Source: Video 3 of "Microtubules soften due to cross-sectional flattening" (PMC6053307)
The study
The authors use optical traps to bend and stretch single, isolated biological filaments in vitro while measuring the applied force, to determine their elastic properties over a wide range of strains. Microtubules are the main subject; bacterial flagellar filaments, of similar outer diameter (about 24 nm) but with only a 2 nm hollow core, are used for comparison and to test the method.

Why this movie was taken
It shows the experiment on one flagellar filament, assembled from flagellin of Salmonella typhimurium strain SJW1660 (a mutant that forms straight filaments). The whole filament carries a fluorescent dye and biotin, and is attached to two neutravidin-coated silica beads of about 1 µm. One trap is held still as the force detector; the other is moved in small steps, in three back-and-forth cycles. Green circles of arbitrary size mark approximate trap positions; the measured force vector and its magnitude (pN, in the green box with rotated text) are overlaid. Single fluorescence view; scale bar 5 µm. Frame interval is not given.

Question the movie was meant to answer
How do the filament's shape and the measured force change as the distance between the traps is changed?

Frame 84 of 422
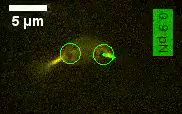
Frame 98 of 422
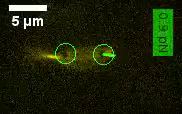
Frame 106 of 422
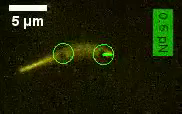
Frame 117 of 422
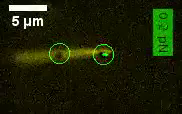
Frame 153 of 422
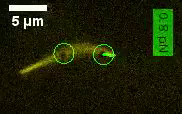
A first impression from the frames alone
The bent filament is three-dimensional at the moving bead, so a simple roll of a planar arch is not enough. Seen: at about 191, 235, 327 and 337 the overhang is sharp to its tip and near full projected length (about 6 µm from the trap centre), so it lies flat in the image plane, yet the attached arch is blurred from the bead onward. At 61, 217 and 229 the reverse holds: the arch is sharp from bead to bead and the overhang turns to haze at the moving bead. Geometry: if a planar bend merely rolled about the trap axis, an overhang parallel to the focal plane would put the arch in the same plane, in focus. So rolling, the notes' main explanation, cannot be the whole story. Inference: the filament leaves the plane within the roughly 2.5 µm covered by the trap circle. Attachments at different azimuths on the two beads could do this. So could a length of the fully biotinylated filament zipping onto the neutravidin surface and wrapping the bead. Either would add hidden local bending or twist that a planar rod model with pivoting ends omits.

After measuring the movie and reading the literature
Filament blur mostly fits roll plus focus offset
In one movie, the bent part of a filament and its free tail come into focus at different times, but a nearly flat filament tilted by roughly 30 degrees with the focus set off its axis fits that pattern in 80 of 81 such frames, so a strong three-dimensional bend at the bead is not needed, although a small one cannot be ruled out.

When the two beads are pushed together, the flagellar filament between them bows into an arch and its free end swings down like a straight tail. The first reader saw that arch and tail are seldom in focus together and argued that the filament must leave its plane at the moving bead.

No depth was recorded, so this rests on blur in one movie of one filament. A test went partly against my reading: an exactly planar filament on a level trap axis fits worse than one with a dihedral near 10 degrees, by more than in any of 16 simulated planar data sets (47.5 against 21-33).

The pattern itself is real. At frame 191 the arch is 1.57 µm wide and the tail 0.5-0.8 µm; at 217, at nearly the same separation, the arch is 0.44 µm and the tail 2.2 µm or more. It occurs in 86 of 223 measurable frames and in all three cycles.

The argument fails on one premise, that a tail sharp along its length must lie flat. In several cited frames the tail is widest beside the bead, or has a waist part-way. That is a line tilted through an off-axis focal plane. Extended past the trap axis, it predicts the arch blur at 192 (1.38 against 1.57 µm), 235 (1.65 against 1.75) and 234 (2.00 against 2.08), but not at 327, where the tail is too uniform to extrapolate. Over 64 frames it beats shuffling yet falls 0.34 µm short.

With roll and focus free in each frame, the planar model meets widths, height and angle in 80 of 81 overhang-sharp frames and 30 of 36 arch-sharp frames; the median roll in the former is 28 degrees. Frames 61, 217 and 229 were too hazy to enter. This shows sufficiency, not proof. A 30 degree bend passes only 43 of 81 and costs more than none, and the method recovers implanted bends, so a large bend is disfavoured.

A bend of about 10 degrees is not. But planar simulations also return 8-12 degrees, and a 10 degree tilted trap axis or a 0.64 µm height step fits equally well.

The microtubule movie, actively kept in focus, shows arch and tail together in fair focus. The source passages and figures seen do not discuss roll, focus or depth for the flagellum. The nearest opened paper, PMC5484680, has the same bead geometry without this effect.

Seen: the blur pattern, its gradient and the fits. Inferred: roll, focus shift. Untested: cause of the small misfit, and any effect on the measured stiffness.

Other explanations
1. Large bend out of plane at the bead (30 deg or more). Against: cost 354 at 30 deg against 296 planar and 247 at 11 deg; only 43 of 81 frames pass; the fit recovers implanted 20, 30 and 40 deg. About 5%. A 20 deg bend is not excluded against strict planarity (281 against 296), but is worse than 11 deg and passes 163 of 223 frames against 194.
2. Small real dihedral (about 10 deg). For: cost 247 against 296, cycles prefer 12, 12 and 8 deg, excess beats 16 of 16 planar simulations; height ratio 0.90 with tangent ratio 1.15 leans the same way. Against: synthetic planar data also return 8-12 deg, so the angle itself is biased; confounded with rival 3. About 30%.
3. Planar filament on a tilted trap axis (10 deg; 251) or a z step of 0.64 µm between arch and overhang (249): equal to rival 2. A z step would itself be a small departure from one plane. Bead heights not measured.
4. Motion blur of the arch: does not explain blur varying linearly along the overhang nor the hazy part changing places; may add width. About 10% as a notable contributor; exposure time is not given.
5. Bead refraction: cannot blur mid-arch in 191 yet spare it in 217 at the same separation. About 2%.
6. Compression or overlay: unlikely, states persist and recur.

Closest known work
Nearest opened: PMC5484680 (keyword passages): biotinylated microtubules held laterally on 1.06 µm Neutravidin beads; beads act as hinges and the filament bends locally at the bead; attachment on a shared bead is uncontrolled. Same geometry; the passages read do not treat different focus of arch and overhang.
PMC6053307 (source, opened): same movie; models the off-centreline bead load but not roll, defocus or out-of-plane shape of the flagellum.
PMC6408500 (abstract only): 3D filament bending simulation, not this assay.
Searches gave no paper reporting this blur pattern. Darnton and Berg 2007 and Louzon 2017 were not opened.
Left as new: nothing firm; at most an unresolved departure of about 10 deg from planarity in one filament.

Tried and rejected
Duplicate or spliced frames: none.
Overhang-only prediction in all frames: poorly conditioned where the overhang is nearly uniform. In the 80- and 42-frame groups it did not rank arch widths (rho 0.17, p 0.14; -0.10, p 0.53), and in 17 arch-sharp frames rho was -0.49. In the bootstrapped 64-frame subset rho was 0.51, but it under-called blur by 0.34 µm.
Height against angle ratios: 0.90 and 1.15 in overhang-sharp frames, which goes against a strict plane, but reference angles came from hazy tails (scatter 0.23).
Planar joint fit errs by 0.28 µm rms against 0.09 for the overhang alone, and puts the arch slightly too high in all five cited frames that could be fitted.
A simulation with arbitrary roll and focus gave only 15 of 222 overhang-sharp/arch-blurred frames against 86 of 223; frequency depends on the unknown focus history, so this is unresolved.
End tangent: sharp arch 11-26 deg less steep at the bead centre than the sharp overhang; an in-plane slope change, not a depth test.

